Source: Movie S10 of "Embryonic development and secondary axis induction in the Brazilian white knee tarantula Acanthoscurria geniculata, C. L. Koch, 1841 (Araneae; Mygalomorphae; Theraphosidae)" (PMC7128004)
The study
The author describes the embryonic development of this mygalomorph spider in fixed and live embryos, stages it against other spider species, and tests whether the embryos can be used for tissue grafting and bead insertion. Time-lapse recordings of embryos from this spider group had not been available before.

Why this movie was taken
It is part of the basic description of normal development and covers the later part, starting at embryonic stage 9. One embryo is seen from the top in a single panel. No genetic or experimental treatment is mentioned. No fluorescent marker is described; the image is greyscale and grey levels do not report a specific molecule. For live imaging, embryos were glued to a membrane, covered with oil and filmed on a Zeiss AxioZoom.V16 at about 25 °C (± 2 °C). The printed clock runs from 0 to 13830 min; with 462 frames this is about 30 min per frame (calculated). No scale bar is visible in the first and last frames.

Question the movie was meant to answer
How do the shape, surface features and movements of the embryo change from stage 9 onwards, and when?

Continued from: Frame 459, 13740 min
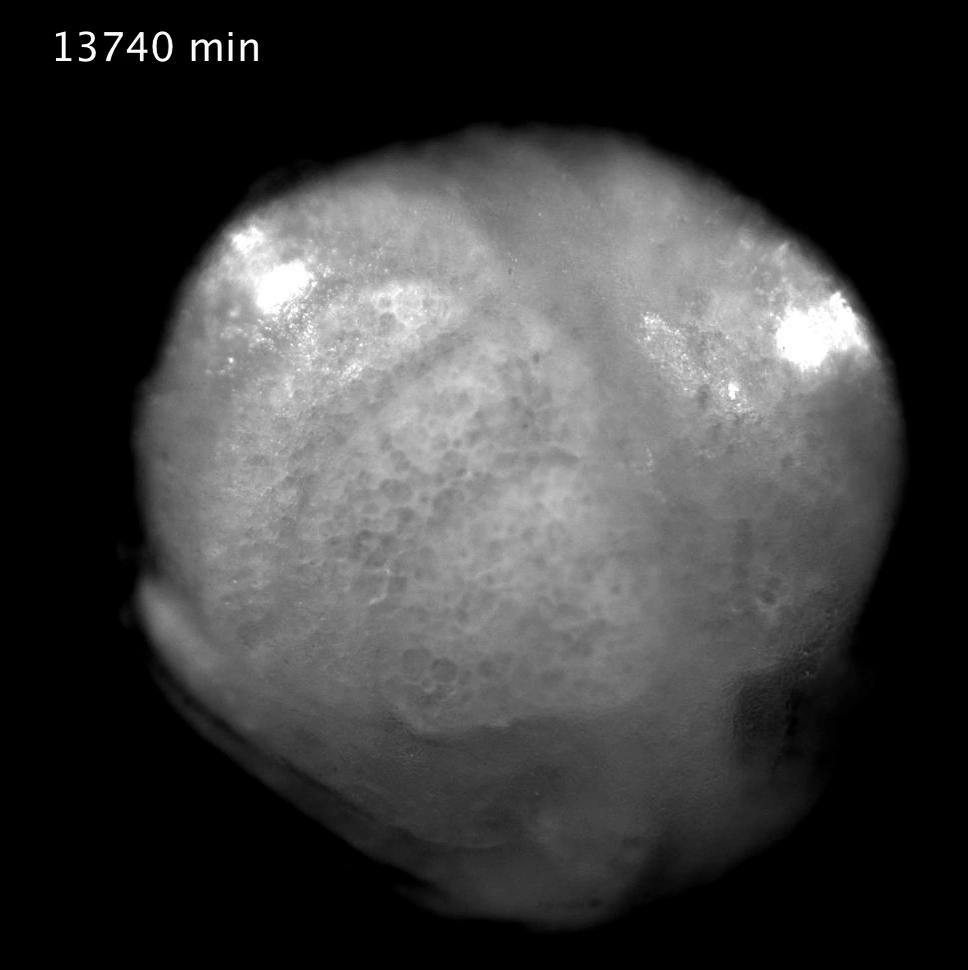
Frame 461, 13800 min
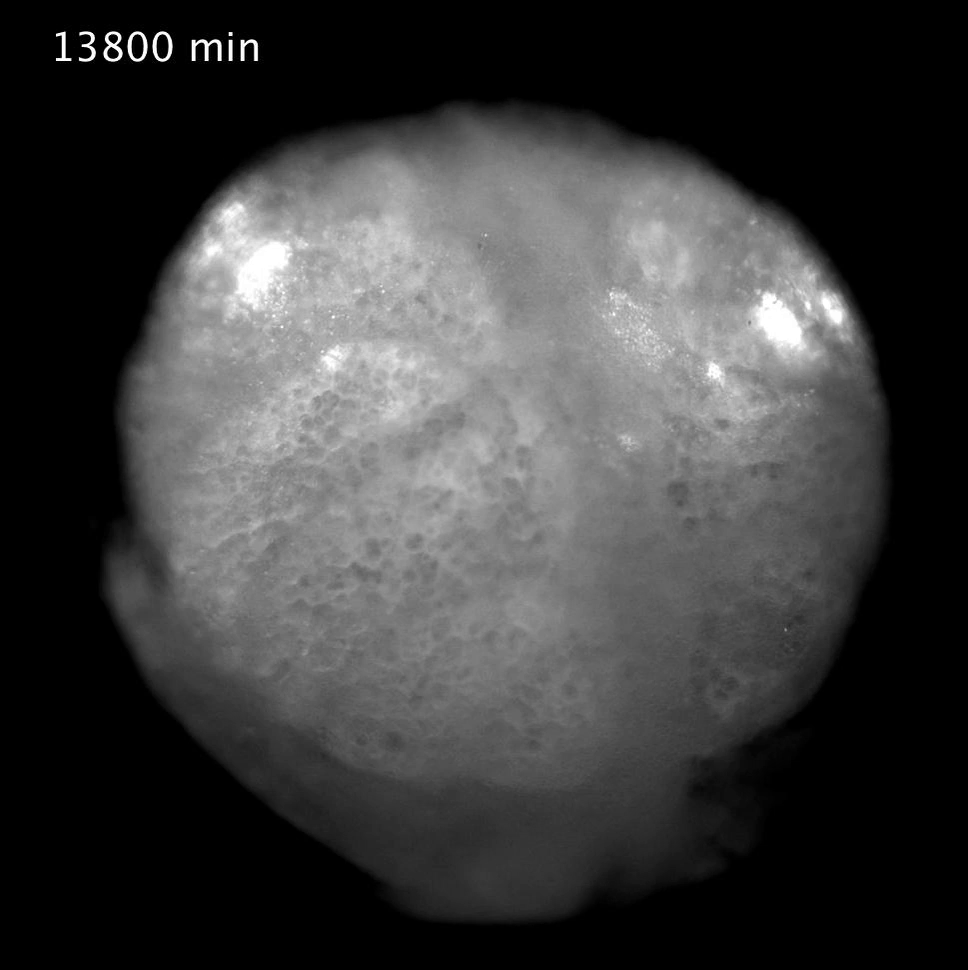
The embryo is probably still working free of its coverings, and now body and covering slip past each other. In the first 30 minutes the outline springs back upward at both its upper and lower edges, and the speckles right of the midline strip rise with it, while most of the yolk compartments stay or drop slightly. In the next 30 minutes the compartments and the pit on the lower right flank drop quickly while the upper edge stays nearly still. The earlier slide has thus given way to recoil and surge. A stretched covering snapping back over the body would fit the first step; body-wall contraction moving internal fluid could drive the second, though none is visible.

Because speckles and yolk move in opposite directions, they must lie in different layers, the speckles probably on residual covering, although less mobile body wall is possible.

The opisthosoma now has a rounded lower border above a dim zone, with a ragged fringe on the right and a projecting flap on the left. These edges fit crumpled covering, while the dim zone may also contain the prosoma and legs. Complete emergence is still not visible.

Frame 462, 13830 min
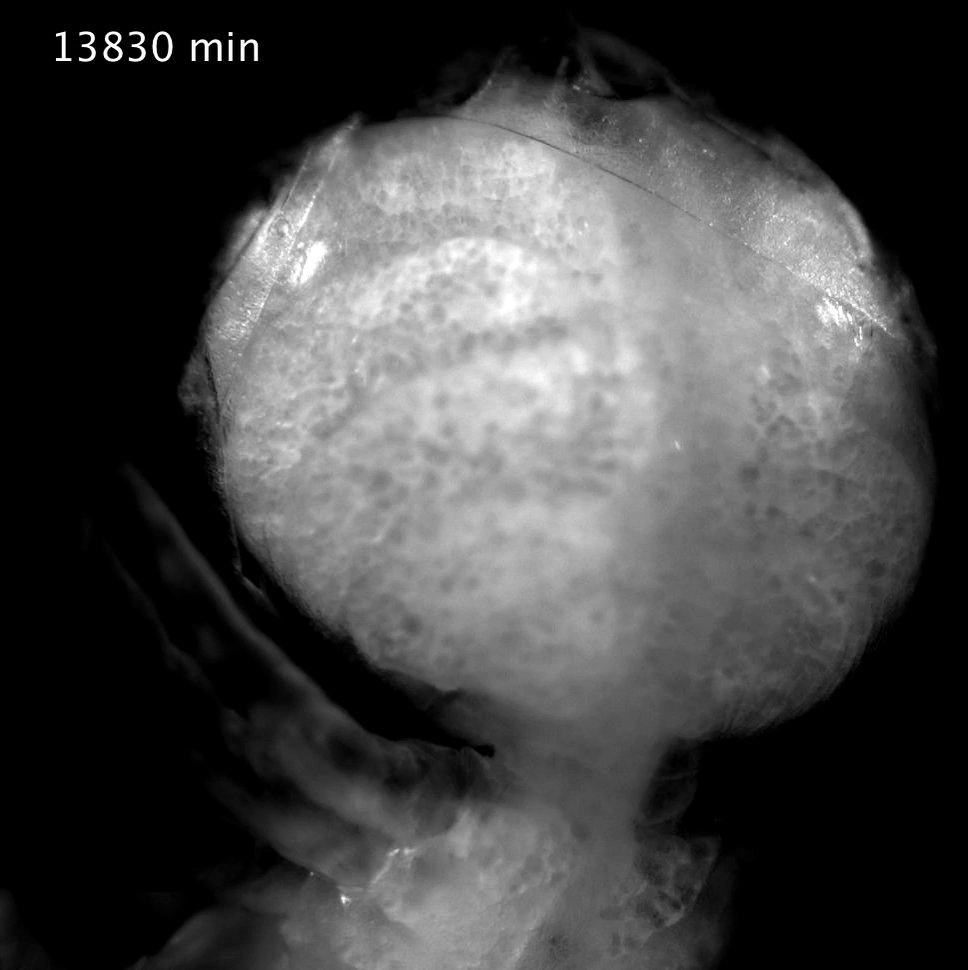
The spider is now hatching unmistakably: in 30 minutes its front body and legs have come free, while the back of the opisthosoma still sits in a cap of covering. The dim zone has opened into a narrow waist, the pedicel, joining the rounded opisthosoma to the prosoma. Several long legs now extend from the prosoma across open space, so the flap I read as crumpled covering may have been partly folded legs.

The covering has sharp free edges around the upper opisthosoma, with crumpled film beyond, the first clear evidence that it has split and slipped back. The bright speckling is now mostly confined to this cap, supporting covering over body wall as its source. Fluid pressure and muscle contraction probably spread the legs and pushed the body out, perhaps after the egg teeth helped split the covering, but neither is seen.

Yolk still fills the opisthosoma, in transverse bands that probably reflect segmental midgut lobes beside the presumed heart strip. The hatchling therefore probably still lives on yolk.

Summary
A spider embryo builds its body as a sheet of tissue around yolk, which serves as food store and scaffold. Over 9.6 days, this one changed from a yolk-dominated sphere into a hatching spiderling. From the start to about 1500 min, serial lobes thickened and broadened while the facing sides of the germ band drew apart over the yolk, probably early inversion. The lobes then lengthened into slender limbs by about 4020 min, probably through proliferation and cell rearrangement. The body turned beneath its coverings from about 4620 to 5940 min. Opposing limb rows parted again until about 7410 min, probably as inversion continued. Chelicerae and a probable labrum were in view by 7800 min, then the head swung over the yolk. Egg teeth appeared on both pedipalp bases at about 8000 min and were crisp by about 8400 min; limb joints were clearer by 11040 min, and probable claws darkened from about 12150 min. The body drew back and returned (11910 to 12780 min), rolled forward with increasing speed, and shifted abruptly from 13500 min. By 13830 min, the prosoma and legs were free, joined by the pedicel to a yolk-filled opisthosoma still capped by split covering.

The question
The movie answers it partly. It clearly shows and times limb outgrowth (about 1500 to 4050 min), the limbs and head coming into view (7800 min), the egg teeth (about 8000 to 8400 min), the sharpening of surface parts (about 11040 min) and hatching (abrupt from 13500 min, unmistakable at 13830 min). Movement changes from slow tissue transport and body turning to an accelerating roll and sudden shifts. Inversion is supported by facing rows parting at 0 to 1500 min and again at 5940 to 7410 min, but no ventral midline is visible behind the head and tipping contributes. Ventral and dorsal closure, opisthosomal limb buds and spinnerets cannot be followed. The single view makes growth hard to separate from rotation, and 30-minute sampling hides muscle twitches.

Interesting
1. The embryo turned gradually while surface speckles stayed in place (4620 to 5940 min), and another embryo in the same study also turned over a few hours once its limbs were long. Shifting tissue and yolk balance could reorient it inside its coverings. I am fairly sure of the turn, not its cause. Filming tilted eggs, tracking marked yolk and limbs, and inhibiting muscle would test this.

2. The egg teeth darkened almost three days before the limb-tip points (about 8000 to 8400 versus 12150 min). Hatching tools may sclerotize ahead of claws; in another spider the egg teeth sit on the embryonic cuticle, which is shed at hatching, and a new cuticle forms beneath it later (PMC3141654). I am fairly sure of the order, although turning and focus affect when each point can be seen. Staged cuticle preparations or electron microscopy would check it, and ablating the teeth would test their role in opening the covering.

3. The body escaped in bursts and pauses, and shortly before the legs came free the speckled covering recoiled upward while the yolk moved down (13740 to 13770 min). Fluid pressure from body-wall contraction could drive this. I am sure of the uneven displacement but unsure of the mechanism. Filming at seconds per frame, with pressure measurements or muscle block, would distinguish active pushing from release by a splitting covering.

